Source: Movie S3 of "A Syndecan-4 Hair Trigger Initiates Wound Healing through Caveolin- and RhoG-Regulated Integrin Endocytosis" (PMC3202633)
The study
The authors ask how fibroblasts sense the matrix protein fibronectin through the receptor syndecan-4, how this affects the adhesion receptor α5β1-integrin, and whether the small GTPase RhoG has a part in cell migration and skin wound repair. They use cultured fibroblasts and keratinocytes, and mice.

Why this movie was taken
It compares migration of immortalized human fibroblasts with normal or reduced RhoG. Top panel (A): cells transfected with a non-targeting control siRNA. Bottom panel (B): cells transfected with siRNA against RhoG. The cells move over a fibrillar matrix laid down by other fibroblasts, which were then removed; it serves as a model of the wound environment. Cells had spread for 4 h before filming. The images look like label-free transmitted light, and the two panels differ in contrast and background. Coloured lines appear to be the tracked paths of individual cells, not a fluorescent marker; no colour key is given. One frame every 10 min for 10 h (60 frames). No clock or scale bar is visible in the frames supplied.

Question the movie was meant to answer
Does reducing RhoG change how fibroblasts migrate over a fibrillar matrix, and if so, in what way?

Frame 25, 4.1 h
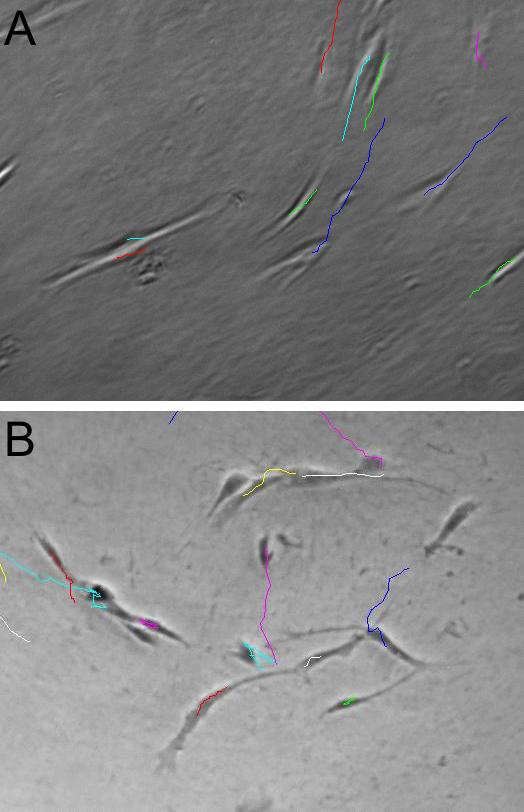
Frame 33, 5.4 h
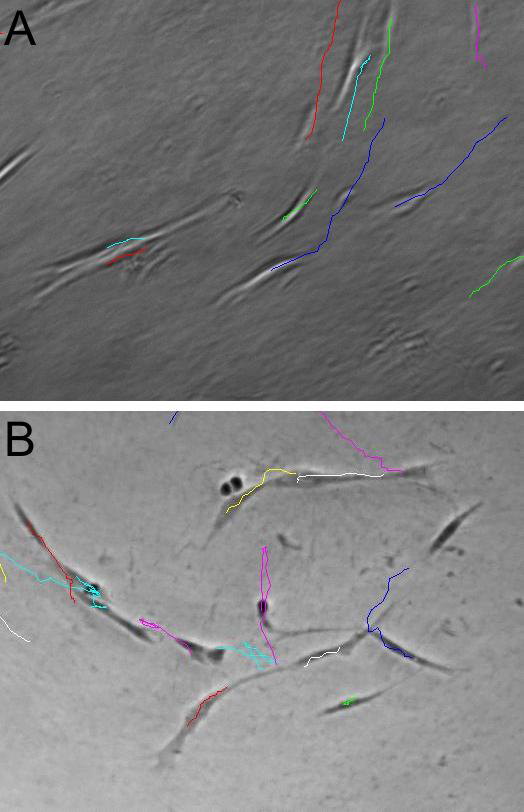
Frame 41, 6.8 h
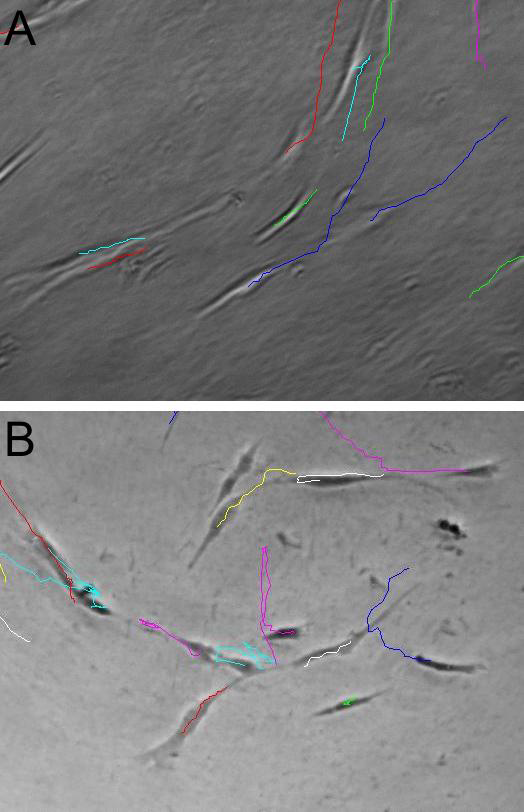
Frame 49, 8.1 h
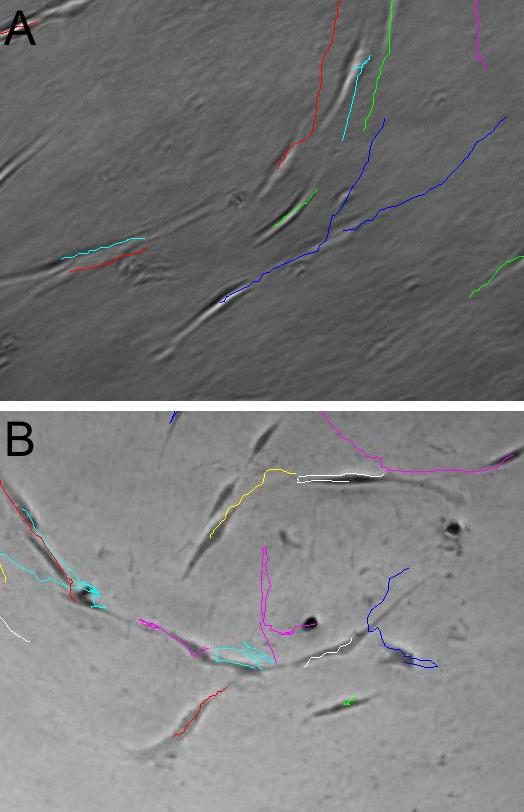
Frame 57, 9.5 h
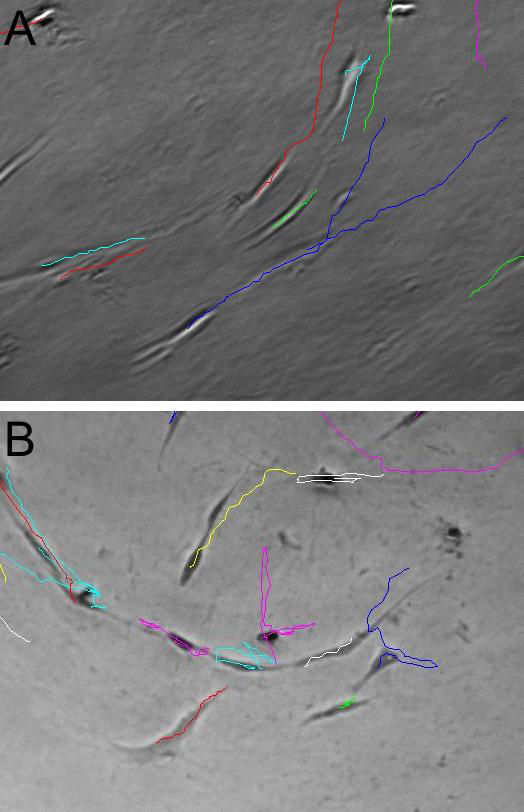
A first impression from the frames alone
RhoG-depleted cells keep a migration axis but swap which end leads. Frames show three cells retracing paths close to their outbound ones: one from about 4.4 h, the upper-pair cell from about 5.1 h, and the once-forked cell from about 7.5 h. Two do it by building protrusion at the former rear, and the upper-pair cell turns its old thin tail into its front. The defect therefore looks less like random wandering and more like failed front-rear choice with axis sensing intact. Inference: fibrils still set the line, while the signal that names one end as front is unstable. A single persistence value would hide this difference. Few cells are tracked, and one control cell also reverses.

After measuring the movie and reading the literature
Some RhoG-depleted fibroblasts turn back along their paths
In one filmed field, 5 of 9 measurable RhoG-depleted fibroblasts made an about-turn (three of them checked to retrace their own paths closely) against 1 of 9 control cells, a difference too small to be statistically secure and similar to the back-and-forth "shunting" later described for cells lacking caveolin.

A fibroblast on a fibre must settle which line to follow and which end leads. The first reader proposed that RhoG-depleted cells keep the line and lose the choice of end.

The limits come first. This is one field per condition, with no label for fibronectin or Rac1 and no rescue, so cause is untested. In the depleted panel 5 of 9 measurable tracks make a turn above 135°, against 1 of 9 in the control; Fisher p is 0.13, rising to 0.64 with the finest steps. Without two crowded cells, which the paper's rule would exclude, it is 3 of 7 (p=0.26). Only 2 of 9 depleted tracks both reverse and keep one axis.

The retracing itself is real in all three named cells. The vertical cell goes 82 px out and 76 back, the upper-pair cell 69 and 63, the forked cell 51 and 52, each return within about 9 px of the outbound path. Kymographs with the drawn lines masked agree. Large turns lean to near 180°: nine above 135° and six between 45° and 135°, and thinning all tracks alike keeps that shape, eight and five.

The shared end-swap does not hold. One of three named cells, the vertical one, extends a process from its former rear and follows it, and later it turns 90° and reverses again. The forked cell snaps its tail in, rounds up and re-spreads. The upper-pair cell's body slides toward a tail that then snaps back, and the cell rounds. Contact is a live rival: the vertical cell had touched the curved body, and two other reversing cells sit in a chain. So is the matrix, which may differ between fields.

The source reports lower persistence at unchanged speed and likens it to syndecan-4 loss; no reversal count was found in the text read or in Figure 7. Later papers from the same laboratory separate the two modes for other proteins: RCC2-, coronin-1C- and caveolin-depleted cells shunt along fibres, while syndecan-4-null cells wander with high curvature. As the 2011 model puts caveolin below RhoG, shunting after RhoG loss would be an expected case of a known kind.

What is left is a small lead: by mode of movement RhoG loss may sit with caveolin loss rather than syndecan-4 loss. Published persistence values cannot decide, because all three are similarly low in Figure 7J-L. Curvature and turning angles from the authors' tracks could.

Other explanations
1. Matrix difference between the two fields (about 0.2). A's background looks more aligned (orientation order 0.88 v 0.35), but the contrast modes differ so the values cannot be compared. Against as the whole answer: pooled siRNA and knockout data lose persistence.

2. Contact or crowding (about 0.2). 2 of the 5 reversing cells sit in a touching chain. The vertical cell touched the curved body at frames 20-24 before turning, then moved onto a neighbour's process. The white cell's tail was crossed by another cell at frames 24-37. Against: the forked cell reverses with no neighbour visibly ahead.

3. Tail anchoring or rounding and re-spreading (about 0.15). Seen in 2/3 named cells. RhoG knockdown is reported to stabilise adhesions (abstract) and shorten protrusions. Against: the vertical cell turned without it; caveolin shunting was attributed to protrusion choice, not detachment.

4. Chance (about 0.05 for the retracing being unreal; the A-B contrast alone could well be chance at p=0.13-0.64).

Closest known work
NEAREST: PMC4505459 (opened). Caveolin-1 depleted or knockout fibroblasts on cell-derived matrix follow fibres but shunt back and forth, with low persistence and curvature only slightly above control; Sdc4-/- cells show double the curvature. Same behaviour, matrix and laboratory. Differs: caveolin, not RhoG; the passages read give no RhoG-depleted tracks.
PMC4179493 (opened): RCC2 or Coro1C depletion gives shunting on matrix and on 5-µm fibronectin stripes, scored by curvature and turn frequency, i.e. the first reader's proposed test for other proteins.
PMC6435757 (opened at keyword passages): RhoG knockdown lowers protrusion distance and persistence; no fibre reversals in the passages read.
PMC3898272 (opened): corrects a caveolin blot in Fig 7L only.
LEFT AS NEW: only that 5/9 RhoG-depleted tracks in one published clip reverse in a similar way.

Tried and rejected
- All three named cells swap front and rear: rejected, 1/3.
- Reversing cells keep one axis throughout: rejected as a rule, 2/9 tracks.
- Controls never reverse: rejected, 1/9, and 2-3/9 at short steps.
- Bias from curated B tracks: thinning all tracks alike to one point per 4 frames left 5/9 v 1/9 unchanged, but this does not remove the curation.
- White-cell tail-tip kymograph: inconclusive.
- Phase-correlation drift, A landmarks and one B landmark: poor matches.
- Structure tensor for matrix direction: confounded by different contrast in A and B.
- Automatic track heads on overlapping ink: scrambled.

